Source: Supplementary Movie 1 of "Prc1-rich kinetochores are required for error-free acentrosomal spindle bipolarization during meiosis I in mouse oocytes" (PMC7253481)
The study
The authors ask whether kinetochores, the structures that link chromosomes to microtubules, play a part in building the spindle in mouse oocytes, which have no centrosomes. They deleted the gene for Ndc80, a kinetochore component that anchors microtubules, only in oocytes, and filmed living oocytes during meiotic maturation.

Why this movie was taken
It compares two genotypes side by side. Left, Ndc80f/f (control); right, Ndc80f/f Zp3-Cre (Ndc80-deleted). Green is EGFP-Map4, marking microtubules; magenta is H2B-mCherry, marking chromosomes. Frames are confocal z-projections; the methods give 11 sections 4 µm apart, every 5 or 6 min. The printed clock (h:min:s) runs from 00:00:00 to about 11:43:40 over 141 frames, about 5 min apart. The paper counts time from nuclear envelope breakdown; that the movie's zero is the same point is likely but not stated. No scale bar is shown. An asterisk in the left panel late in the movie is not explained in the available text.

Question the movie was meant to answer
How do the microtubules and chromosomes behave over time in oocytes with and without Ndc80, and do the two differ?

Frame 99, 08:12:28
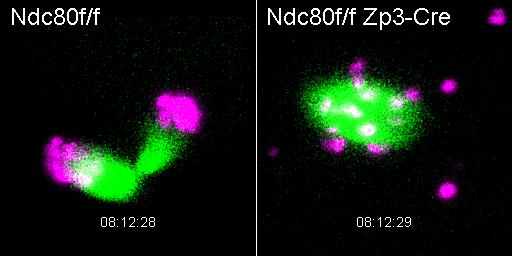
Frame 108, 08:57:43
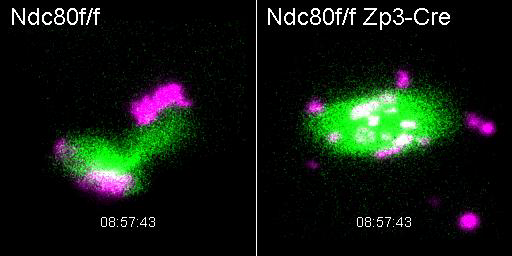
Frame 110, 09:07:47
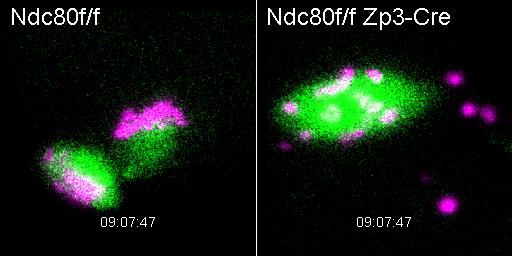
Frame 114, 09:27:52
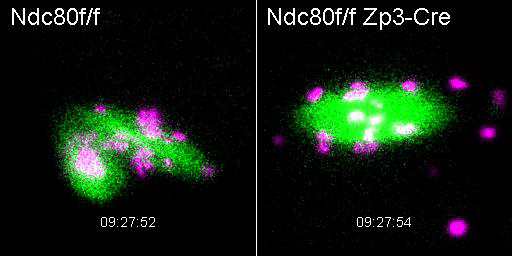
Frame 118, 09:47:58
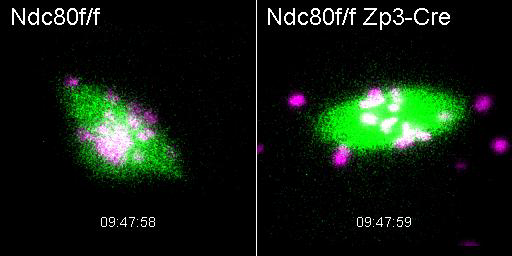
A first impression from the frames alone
A bipolar spindle forms and lasts for hours without Ndc80, after the first attempt failed. Seen: an oval array persists from about 8:02, lengthens until about 8:57 and becomes tapered, whereas an oval at about 7:27-7:42 rounded up. Another movie of the study labels what appears to be this oocyte MII. Inference: requirements for bipolarity may differ between the meiotic divisions or change with cytoplasmic age, freer PRC1 or kinesin-5, or residual Ndc80. Because chromosomes were scattered rather than belted when it elongated, a prior belt is not strictly necessary in this setting.

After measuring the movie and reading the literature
Late bipolar spindle without Ndc80: already reported
The Ndc80-lacking egg cell does build a lasting two-ended spindle after its first division, but this is a headline result of the same paper (38 of 56 egg cells), which also did most of the follow-up tests.

What could not be tested comes first. I found no experiment holding plain Ndc80-deleted oocytes in meiosis I for the same time, and none removing Prc1 from deleted meiosis II eggs. This movie is one deleted oocyte, and none of the five other movies opened is an independent repeat.

The observation is real. In meiosis I the microtubule mass stays irregular and some chromosomes drift off. After 5:41:45, which Movie 3 sets as anaphase, the mass fades, compacts and brightens. A first oval reaches an aspect ratio of 1.54 at 7:32 and rounds to 1.08 at 7:52. From 8:02 a second oval lengthens at nearly constant width, passes 2.06 at 8:58 and reaches about 2.3. It lasts about 3.7 h to the end of the film, with the first and last frames marginal (1.52 and 1.56 at the lowest threshold). Saturation does not create the shape. Its ends taper no more than the control's. Chromosomes are spread while it lengthens and form only a loose, unsteady belt around 10:00-10:45, so in this oocyte a belt did not come first.

The explanation is the paper's own: Movie 2 labels the oval MII. Stable bipolar spindles formed in 0 of 58 deleted oocytes in meiosis I and in 38 of 56 in meiosis II; 18 of 56 did not. Ndc80 is 0.04 of control by blot and undetectable at kinetochores in 21 meiosis II oocytes. Prc1 is higher in meiosis II, extra Prc1 significantly rescues meiosis I, and meiosis II cytoplasm supports bipolarity around meiosis I chromosomes in 10 of 10 fusions. Extra HSET or Kif11 did not significantly rescue. Bead spindles had already shown kinetochores are dispensable in mouse eggs. A later paper's proTAME hold, with mutant Ndc80 and MPS1 inhibited, still failed. Time alone is therefore unlikely but not excluded.

What is left is small. Between 7:42 and 8:02 the projected axis changed by about 68 degrees while the chromosome pattern turned about 3. Poles may have re-formed on a new axis, but tilt is possible, the pattern match was imperfect, and Fig. 1b shows no clear matching gap in the likely bars, though other bars lose and regain bipolarity.

Verdict: real, correctly interpreted as a difference between the divisions, and a headline of the source paper.

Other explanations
(a) Time or cytoplasmic age alone, without entering MII: about 10%. For: Prc1 rises within MI (0.15 to 0.45). Against: 10 of 10 fusions to MII cytoplasm were bipolar around MI chromosomes, with the example shown at 4 h after NEBD. NDC80-9D oocytes with MPS1 inhibited did not bipolarise even under prolonged proTAME arrest, but that is a mutant plus an inhibitor, not loss of Ndc80. Not run on the plain deletion as far as I found.
(b) Residual Ndc80: about 3%. For: the blot shows 0.04 of control, not zero. Against: undetectable at kinetochores in 20 MI and 21 MII oocytes, and the same residue did not rescue MI in 58 of 58.
(c) Display scaling or projection artefact for the late spindle: under 2%. For the earlier rounding at 7:42-7:57, tilt through depth is a live rival, about 40%; only z-stacks would decide.
(d) More kinesin-5 or HSET in MII: likely contributory; the paper lists them as upregulated in MII. Localisation not directly affected by deletion; overexpressed HSET or Kif11 did not significantly rescue MI. No kinesin-5 inhibition of the late spindle was found.

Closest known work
PMC7253481 (source, opened): the same oocyte, result and interpretation. Left over: only the brief axis change in one oocyte.
PMC12214816 (EMBO J 2025, opened in passages): cites the source for kinetochore-independent bipolarisation in MII, and adds a proTAME hold in MI for NDC80-9D oocytes with MPS1 inhibited, still not bipolar. Differs: mutant plus inhibitor.
PMC2664963 (opened in passages): DNA-bead spindles in mouse MII eggs are bipolar without kinetochores. Differs: beads, not Ndc80-deleted chromosomes.
PMC4608789 (not opened, abstract in search only): Drosophila oocytes lacking NDC80 or SPC105R; spindle assembly starts independently of kinetochores.

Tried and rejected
Saturation as the cause of the oval: rejected by three thresholds. Simple in-plane turning as the cause of the 7:42-8:02 axis change: rejected (chromosomes about 3 degrees, axis about 68). Pure end-on tilt of a rigid spindle: disfavoured because the minor axis widens from 67 to 81 px, not excluded. Matching to one bar of Fig. 1b: bars 4 and 5 of the deleted set both start anaphase near 5.67 h, and neither clearly shows a gap at 7:52; not resolved, and a point against a true 3D collapse. Movie 8 not opened because of the limit. One call named a non-existent tool.

